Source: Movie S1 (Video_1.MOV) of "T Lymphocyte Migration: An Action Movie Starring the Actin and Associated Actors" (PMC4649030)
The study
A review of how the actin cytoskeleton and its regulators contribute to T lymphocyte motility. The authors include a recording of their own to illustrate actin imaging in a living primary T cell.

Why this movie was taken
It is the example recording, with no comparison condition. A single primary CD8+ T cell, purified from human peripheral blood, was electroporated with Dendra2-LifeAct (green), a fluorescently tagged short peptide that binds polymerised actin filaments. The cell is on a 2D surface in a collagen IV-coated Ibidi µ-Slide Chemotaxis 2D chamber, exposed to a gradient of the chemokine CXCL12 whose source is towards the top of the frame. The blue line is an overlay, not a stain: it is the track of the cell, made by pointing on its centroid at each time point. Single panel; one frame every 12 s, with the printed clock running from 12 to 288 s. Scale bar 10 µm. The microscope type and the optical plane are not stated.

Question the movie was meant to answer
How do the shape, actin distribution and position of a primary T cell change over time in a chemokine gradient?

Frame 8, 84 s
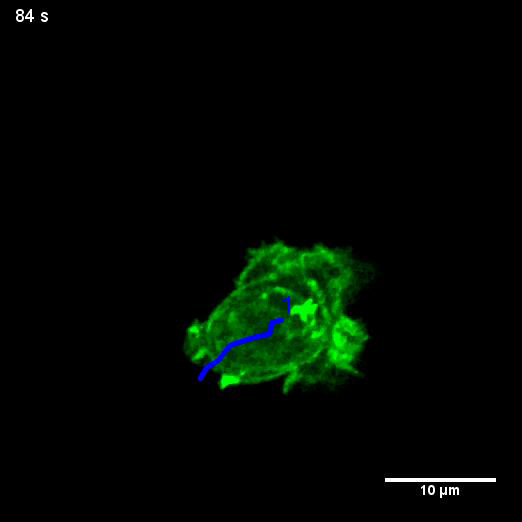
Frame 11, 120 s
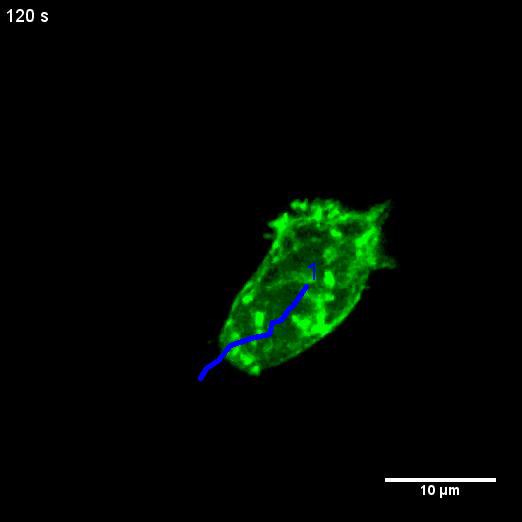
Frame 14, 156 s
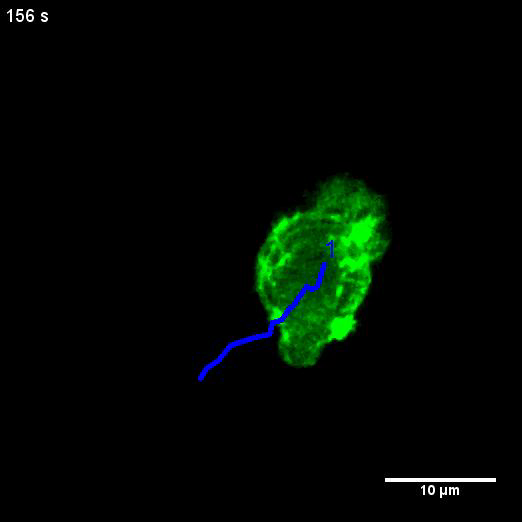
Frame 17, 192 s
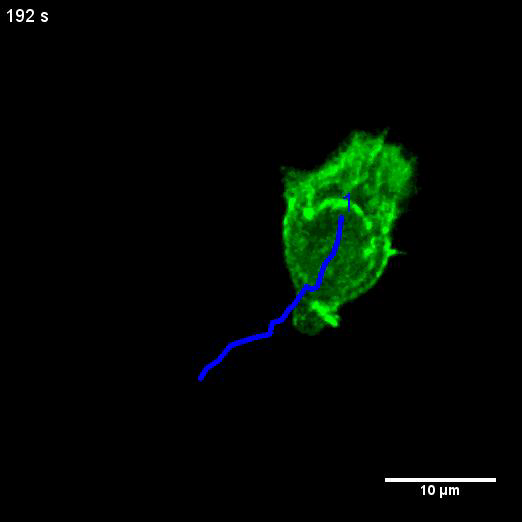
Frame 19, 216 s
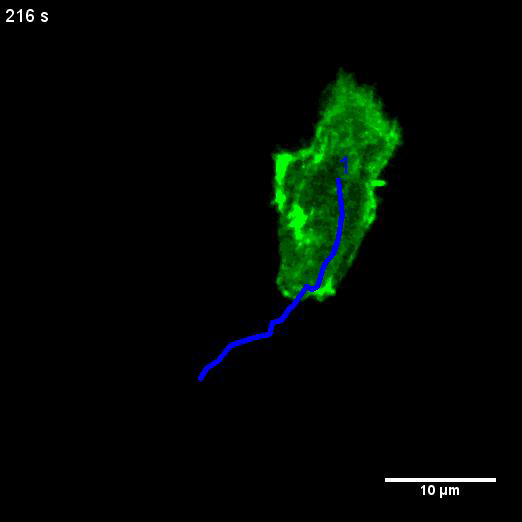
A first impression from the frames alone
Failed fronts may be recycled into the anchors that shape the next uropod. Two sequences look alike. A side lobe is lost by 108 s, leaving a dense patch just inside the flank; dense actin at nearly that place lies beside the rear constriction by 156 s. On the opposite flank, shoulder folds at 204 s become a dense bar and inner clump at 216 s, a flank patch at 228-240 s, and the patch at the neck at 252 s. At 288 s another shoulder on that side has collapsed into a dense bar, but the movie ends. Inference: steering and rear retraction would be linked, with a losing front becoming a contractile or adhesive spot that the cell then passes. The alternation of flanks between the two cases could also swing the tail. The notes describe the parts but do not join them. Two cases cannot exclude coincidence, and the first patch breaks up at 120 s in between.

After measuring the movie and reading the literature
Lost side fronts do not predict tail-neck actin
In one crawling T cell, bright actin spots do appear beside the narrowing tail, but collapsed front or side edges were followed by such spots no more often (6 of 15) than other edge positions were, so the idea that failed fronts are recycled into tail anchors is not supported here.

A crawling T cell pushes out several competing fronts, keeps some and withdraws others, while its rear narrows into a uropod. The first reader proposed that a withdrawn front leaves a dense actin spot that becomes the anchor of the next tail.

The main test went against this. In this one cell I found 15 large losses of front or flank edge. Six of 15 bases later carried a bright patch in the rear zone; random rim points did so 42% of the time, and rim points matched for position along the cell 54%. For front-half losses alone it was 4 of 10 against 58%. None of 18 versions of the test showed an excess. The same measure does find both nominated sequences. The two largest front-half losses, on the right at 144-156 s and 204-216 s, left no rear patch; the third was followed by one, at a site shared with the second sequence. The events are few and overlap, so a modest effect remains possible.

The stills themselves are as described. The lower-right lobe is gone at 108 s, a dense patch lies inside that flank, and dense actin sits beside the rear narrowing at 144-156 s. On the left, folds at 204 s are followed by a bar and clump, a flank patch and then a neck patch at 252 s. The frames are not repeated, although the brightest pixels are clipped.

Neither sequence is unbroken. In the first, a clump already lay near the patch site before the lobe was lost; the site is dim at 96 s and bright at 108 s. In the second, the clump brightens within one 12 s interval about 5 µm from the bar, and the next patch is equally close to clump and bar end. Two of four neck-patch episodes had no front precursor seen, though one may be a return of the first sequence.

The simpler reading, partly inferred, is that actin foci come and go around a ruffling cell and some are overtaken by it. Even that is weakly supported: lab-frame tracking is slightly better at the rear and worse mid-cell. Adhesion, contraction and transfer of actin are untested and would need photoconversion, myosin and integrin labels, and more cells.

The passages and figures viewed in the source paper do not report this link. The nearest opened work shows lamellipodium-derived contractile foci in B cells; only their fate at a migrating T cell's neck would be new, and it is not shown here.

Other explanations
The second and third rivals below are parts of the best explanation, not separate from it.
(1) Recycling of a failed front into a rear contractile or adhesive spot: about 8%. For: order and side match in two sequences; lamellipodium-derived foci that gather myosin are known in contracting B cells. Against: 6/15, no better than chance; the two largest front-half losses left nothing; both sequences are broken; no myosin or integrin label.
(2) Substrate-held actin foci unrelated to lost fronts, overtaken by the cell. For: chain A patch moves about 25 px from f10 to f14 while the centroid moves 44 px, and neck actin returns near the f10 site at f16-18 after the centroid has moved 99 px. Against: the 25 px shift is backward or sideways rather than zero, there are dim gaps, and the lab-frame advantage is weak at the rear and reversed mid-cell.
(3) Folding or compression at the narrowing neck brightens LifeAct locally. For: neck patches lie at concave edges. Against: the f10 and f19 patches are bright before a neck is there, and the width profile has a clear local minimum only at f22, none at f14.
(4) Optical-plane changes and display clipping (0.4-6% of cell pixels saturated) could cause some appearances and gaps; the optical plane is not stated. No duplicated frames.
(5) Left-right alternation swinging the tail: two events, not testable.

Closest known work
Nearest: PMC10715734 (opened). LifeAct B cells spreading on antigen: inner F-actin foci derive from lamellipodia as spreading turns to contraction, and myosin IIA is recruited into ring-like structures. Same: front actin becoming contractile foci. Different: spread B cells at an antigen contact, no uropod or migration. What would be new is only the fate of such foci at the neck of a migrating T cell, which this movie does not establish.
PMC7265309 (opened): in migrating dendritic cells, microtubule loss triggers RhoA/Lfc actomyosin retraction; Lfc lies at trailing edges and retracting protrusions. Passages read do not track a patch from lost front to neck.
PMC13614940 (opened): cytotoxic T cells with actin probes and traction maps; phospho-myosin at rear and front; passages read do not follow lobe fate.
PMC10724141 (not opened; abstract opening): Rac at protrusion, then Rho at retraction.
PMC4136924 (not opened; abstract opening): myosin IIa and LFA-1 distribution in migrating T cells.

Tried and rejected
Nearest-neighbour linking in lab and cell frames: too weak to show anchoring. Distance of rear patches to earlier losses: mixed, inflated by repeated frames. Kymographs and contour overlays: a bright band near x 305-345 at f10-14 and again at f16-18, not continuous. Neck-width profiles: local minimum only at f22, just ahead of the patch. Base-rate test repeated with axially matched rim points, front-only losses, two radii, two loss sizes and three thresholds: no excess in any of 18 versions. The literature searches returned no direct precedent.

